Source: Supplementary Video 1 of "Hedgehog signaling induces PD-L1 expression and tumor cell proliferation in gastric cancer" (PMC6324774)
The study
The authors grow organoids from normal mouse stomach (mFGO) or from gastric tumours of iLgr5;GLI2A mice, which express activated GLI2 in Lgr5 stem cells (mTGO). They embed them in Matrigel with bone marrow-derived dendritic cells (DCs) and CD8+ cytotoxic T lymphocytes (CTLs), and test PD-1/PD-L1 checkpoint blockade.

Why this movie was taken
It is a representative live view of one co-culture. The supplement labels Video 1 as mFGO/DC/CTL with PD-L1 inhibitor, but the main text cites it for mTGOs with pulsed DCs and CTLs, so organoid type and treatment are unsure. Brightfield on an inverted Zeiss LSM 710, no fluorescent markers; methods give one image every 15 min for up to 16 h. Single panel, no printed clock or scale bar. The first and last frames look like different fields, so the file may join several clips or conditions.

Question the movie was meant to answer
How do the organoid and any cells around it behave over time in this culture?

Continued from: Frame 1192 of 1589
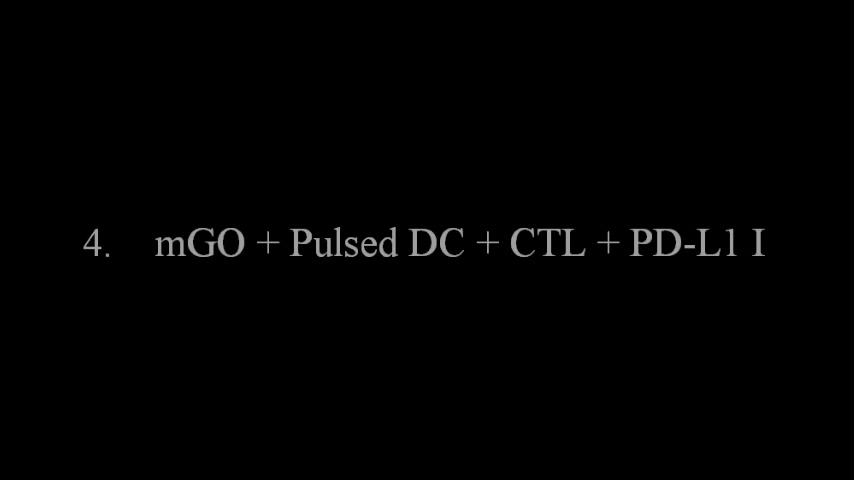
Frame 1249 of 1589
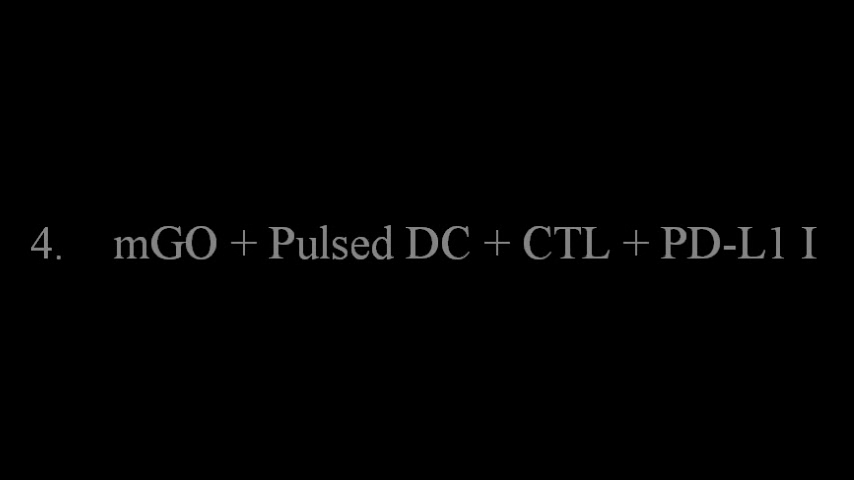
The cultures are still out of view: the condition 4 card finishes its display and fades with the same wording, so this interval shows nothing about the epithelium, the immune cells or the inhibitor, and no biological time can be read from it.

One point affects when a difference might appear in the clip that should follow. In other work, CTLs that recognise their target release interferon-gamma, which raises both MHC I and PD-L1 on nearby epithelial cells. The PD-L1 brake can therefore strengthen over hours of contact, so the inhibitor might matter more later in a recording than at its start, unless the epithelium already carries much PD-L1. PD-L2, the other PD-1 ligand, would probably escape a PD-L1 inhibitor and could leave some restraint. Damage already present in the first view could not be timed from this clip.

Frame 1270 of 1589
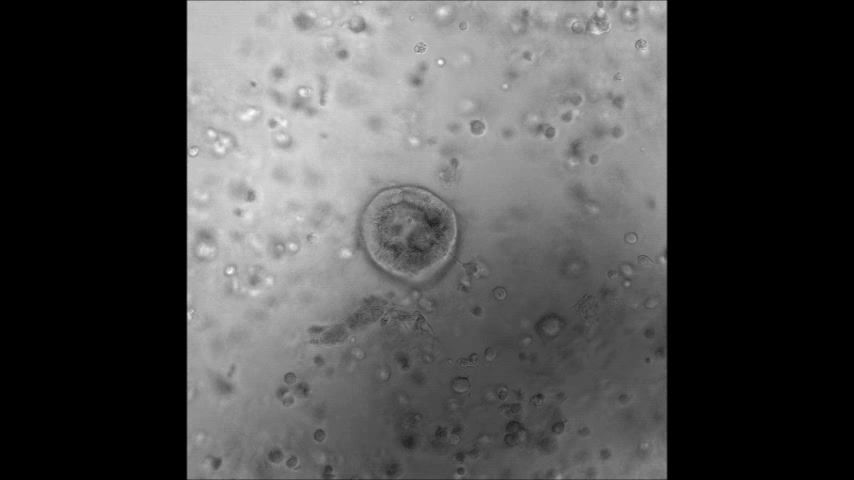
Condition 4 opens with a gastric epithelium that is still closed. A thick, continuous wall surrounds a dark, granular interior with a few paler spaces, probably shed cells and mucus in a partly filled lumen, or wall cells seen face-on. Because this load is present in the first view, it cannot be credited to the inhibitor during this clip. The organoid already has a blunt point at its lower end in that first view and looks slightly more angular one image later. It widens by a few per cent, so uneven tension or a small tilt is likelier than collapse.

Immune-like cells are already reshaping close by. One irregular cell or small cluster beside the lower flank holds a thin process to the rim from the first view and becomes more ragged, as a probing dendritic cell could. An elongated granular mass below, perhaps clustered dendritic or stromal cells or organoid remnants, becomes spikier at its organoid-facing end. Most small round bodies, possibly CTLs, keep their places apart from focus changes, and none visibly enters the wall.

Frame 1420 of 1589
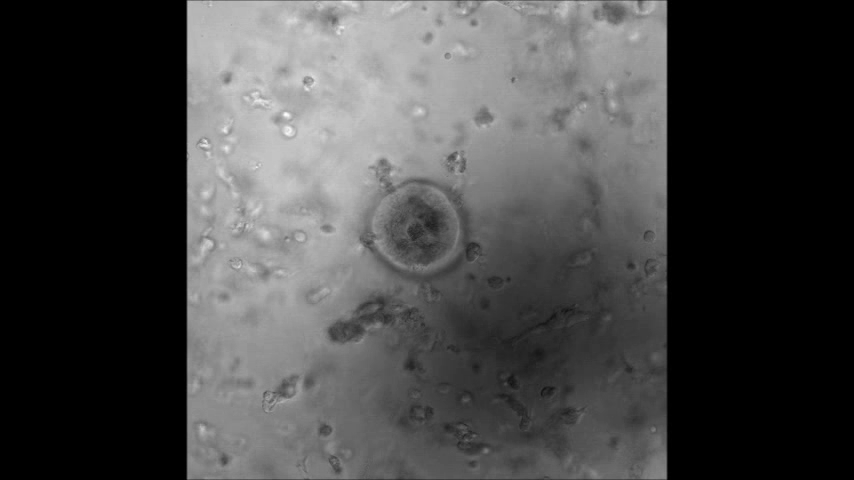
Immune-like cells now change from mostly rounded to actively spreading and gathering at the epithelium. Irregular cells or small clusters appear at both upper shoulders and remain there while reshaping. Others meet the lower pole and then draw away, and late on cells sit against both flanks. This fits motile dendritic cells, perhaps with CTLs, sampling the basal surface, although shape alone cannot identify them. Farther off, a large round cell stays round for much of the interval, sprouts short processes, and is replaced by a long spindle. It probably spread along the matrix as a dendritic or stromal cell, unless another cell moved in. The granular mass below shortens and thickens as it loses its spiky end.

The epithelium loses its blunt point, becomes rounder and ends slightly smaller, with its pale spaces less distinct. Mild compaction or fluid loss would fit, as could a small tilt. Its wall stays smooth beside the contacts, so closer immune engagement has not yet produced visible killing, with PD-L1 inhibitor present.

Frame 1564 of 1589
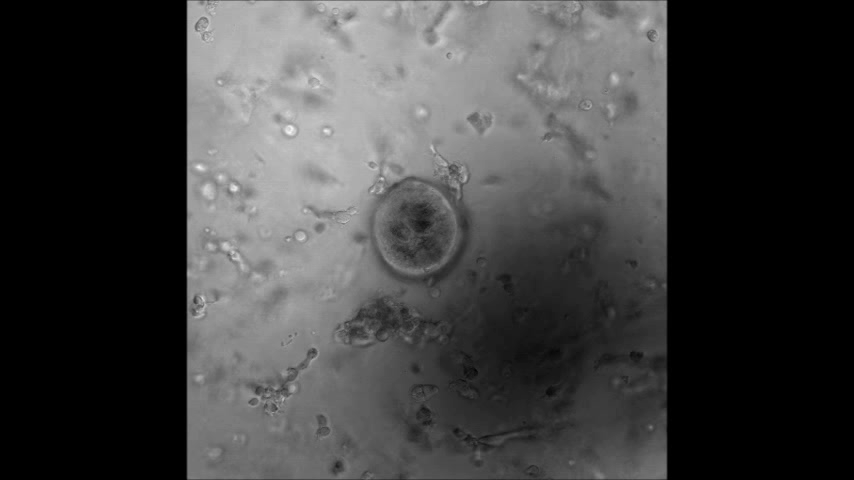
The immune-like cells keep a few contacts with the epithelium while giving up others, so engagement is selective rather than building into a swarm. On one upper shoulder, a ragged cell alternates between a spindle lying along or near the rim and a rounded or ragged body, ending ragged against the rim. On the other, a cluster repeatedly puts out and withdraws a long process, ending with one extended, as a dendritic cell probing the basal surface might. Cells on both flanks leave, and those meeting the lower pole persist for much of the interval before dwindling. The granular mass briefly joins a long strand, then gathers into a cobbled cluster. Its distinct rounded units now favour clustered cells over plain debris, though dying cells could look similar.

The epithelium becomes slightly narrower and taller, so it is reshaping more than shrinking; uneven tension or a tilt would fit. Dark clumps separated by pale spaces persist inside, perhaps luminal material between folds. Its wall stays smooth beneath the lasting contacts, so visible killing remains absent with PD-L1 inhibitor present, although early apoptosis could be missed without a death marker.

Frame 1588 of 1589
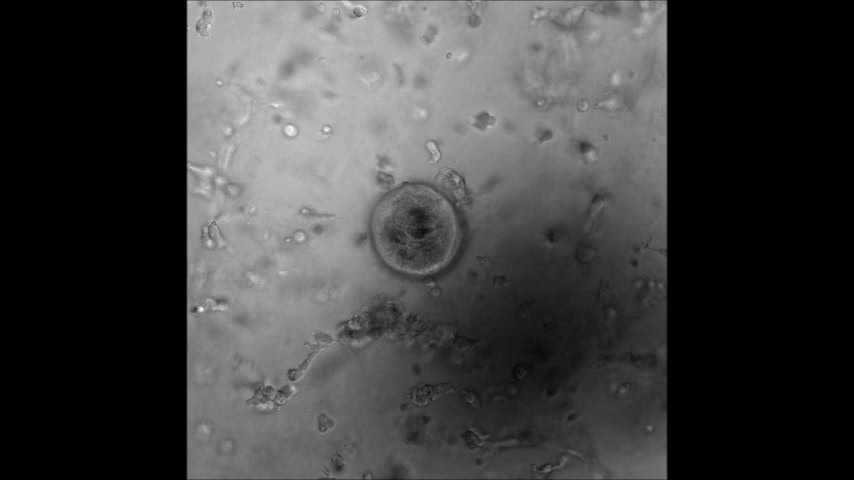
The immune-like cells are still exchanging contacts when the record ends, and the shoulder contacts that had lasted now loosen. On one shoulder, the ragged cell becomes a compact body on a short stalk to the rim, then two bodies sitting just off it, leaving a small knob on the wall that could be a detached fragment or an epithelial bleb. On the other, the cluster withdraws its long process; a separate elongated cell then lies farther out, probably split from it, while a rounded remainder stays against the epithelium. Below, the strand retracts, then a cell chain links the granular mass to a neighbouring cluster, as adhesive dendritic or stromal cells might.

The epithelium returns toward a round outline, so its taller shape was reversible, favouring shifting tension or tilt over damage. Its wall stays closed. Across conditions 3 and 4, these few organoids show immune-like probing without visible killing, so this record cannot exclude a later or molecular inhibitor effect.

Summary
Gastric epithelium forms a closed sheet around a lumen. Dendritic cells present antigen to CTLs, which must reach and recognise epithelial cells to kill them; PD-L1 can restrain this through PD-1. The file joins four separate cultures, each a run of 33 images, about 8 h if taken every 15 min. The companion movie shows the same conditions with organoids labelled mTGO, so mGO here is most likely normal stomach.

Condition 1 (frames 61–388; unpulsed dendritic cells, CTLs): the organoid loses its clear lumen early, darkens and loses roughly two-fifths of its outline area. Condition 2 (451–778; PD-L1 inhibitor, no immune cells): the organoid does not shrink, but its lumen fills and its outline becomes knobbly and angular. Condition 3 (841–1168; pulsed dendritic cells, CTLs): both in-focus organoids compact early, the larger by about a fifth by 871 and the smaller by about a quarter by 922; the smaller later elongates, dents and spreads. Branching cells form and dissolve strands beside them. Condition 4 (1261–1588; pulsed dendritic cells, CTLs, inhibitor): similar cells gather at the epithelium by 1420 and loosen by 1588, while the organoid reshapes reversibly and ends about 15% smaller in outline. No in-focus wall visibly ruptures in conditions 2 to 4, and condition 1 ends as a closed, compact sphere.

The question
The movie answers this partly. Epithelia can lose lumen space and change shape while staying closed. Surrounding cells extend processes, make contacts and release them in the immune co-cultures, whereas the gel of condition 2 is nearly still, so the moving cells probably came with the immune preparations.

It does not show that PD-L1 blockade promotes killing of these organoids. I saw no CTL entry or wall failure with or without inhibitor, and compaction was as strong with unpulsed dendritic cells. There are no cell-type or death markers, only one or two organoids per condition, and focus is uncertain. Normal epithelium may also die slowly: one primary keratinocyte target died about 21 h into co-culture with CTLs (PMC4011687), longer than these clips.

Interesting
1. Organoids compacted early with dendritic cells and CTLs, pulsed or not, but not with inhibitor alone (61–121, 841–922, against 451–778). Immune-cell products might reduce fluid secretion or increase contraction without antigen recognition. Confidence is low with so few organoids and possible focus effects. Test with z-stacks, a membrane reporter, medium conditioned by dendritic cells or CTLs alone, and organoids alone.

2. Branching cells built and dismantled chains near organoids (883–1168, 1450–1588). Nothing similar moved in condition 2, which argues against stroma carried over with the organoids. They could be dendritic cells holding CTLs or probing the basal surface. I am sure of the remodelling, less sure of identity. Label dendritic cells and CTLs separately, stain for CD11c, and omit each population. Blocking PD-L1 can itself slow dendritic cell migration (PMC11777207), so track their speed with and without inhibitor.

3. The condition 4 epithelium became taller, then rounder again, with contacts beside a smooth wall (1420–1588). This could reflect changing actomyosin tension or luminal pressure rather than injury. Confidence is moderate for reversibility, low for cause, since tilt could mimic it. Image in 3D with a caspase reporter, and inhibit myosin in epithelium alone.

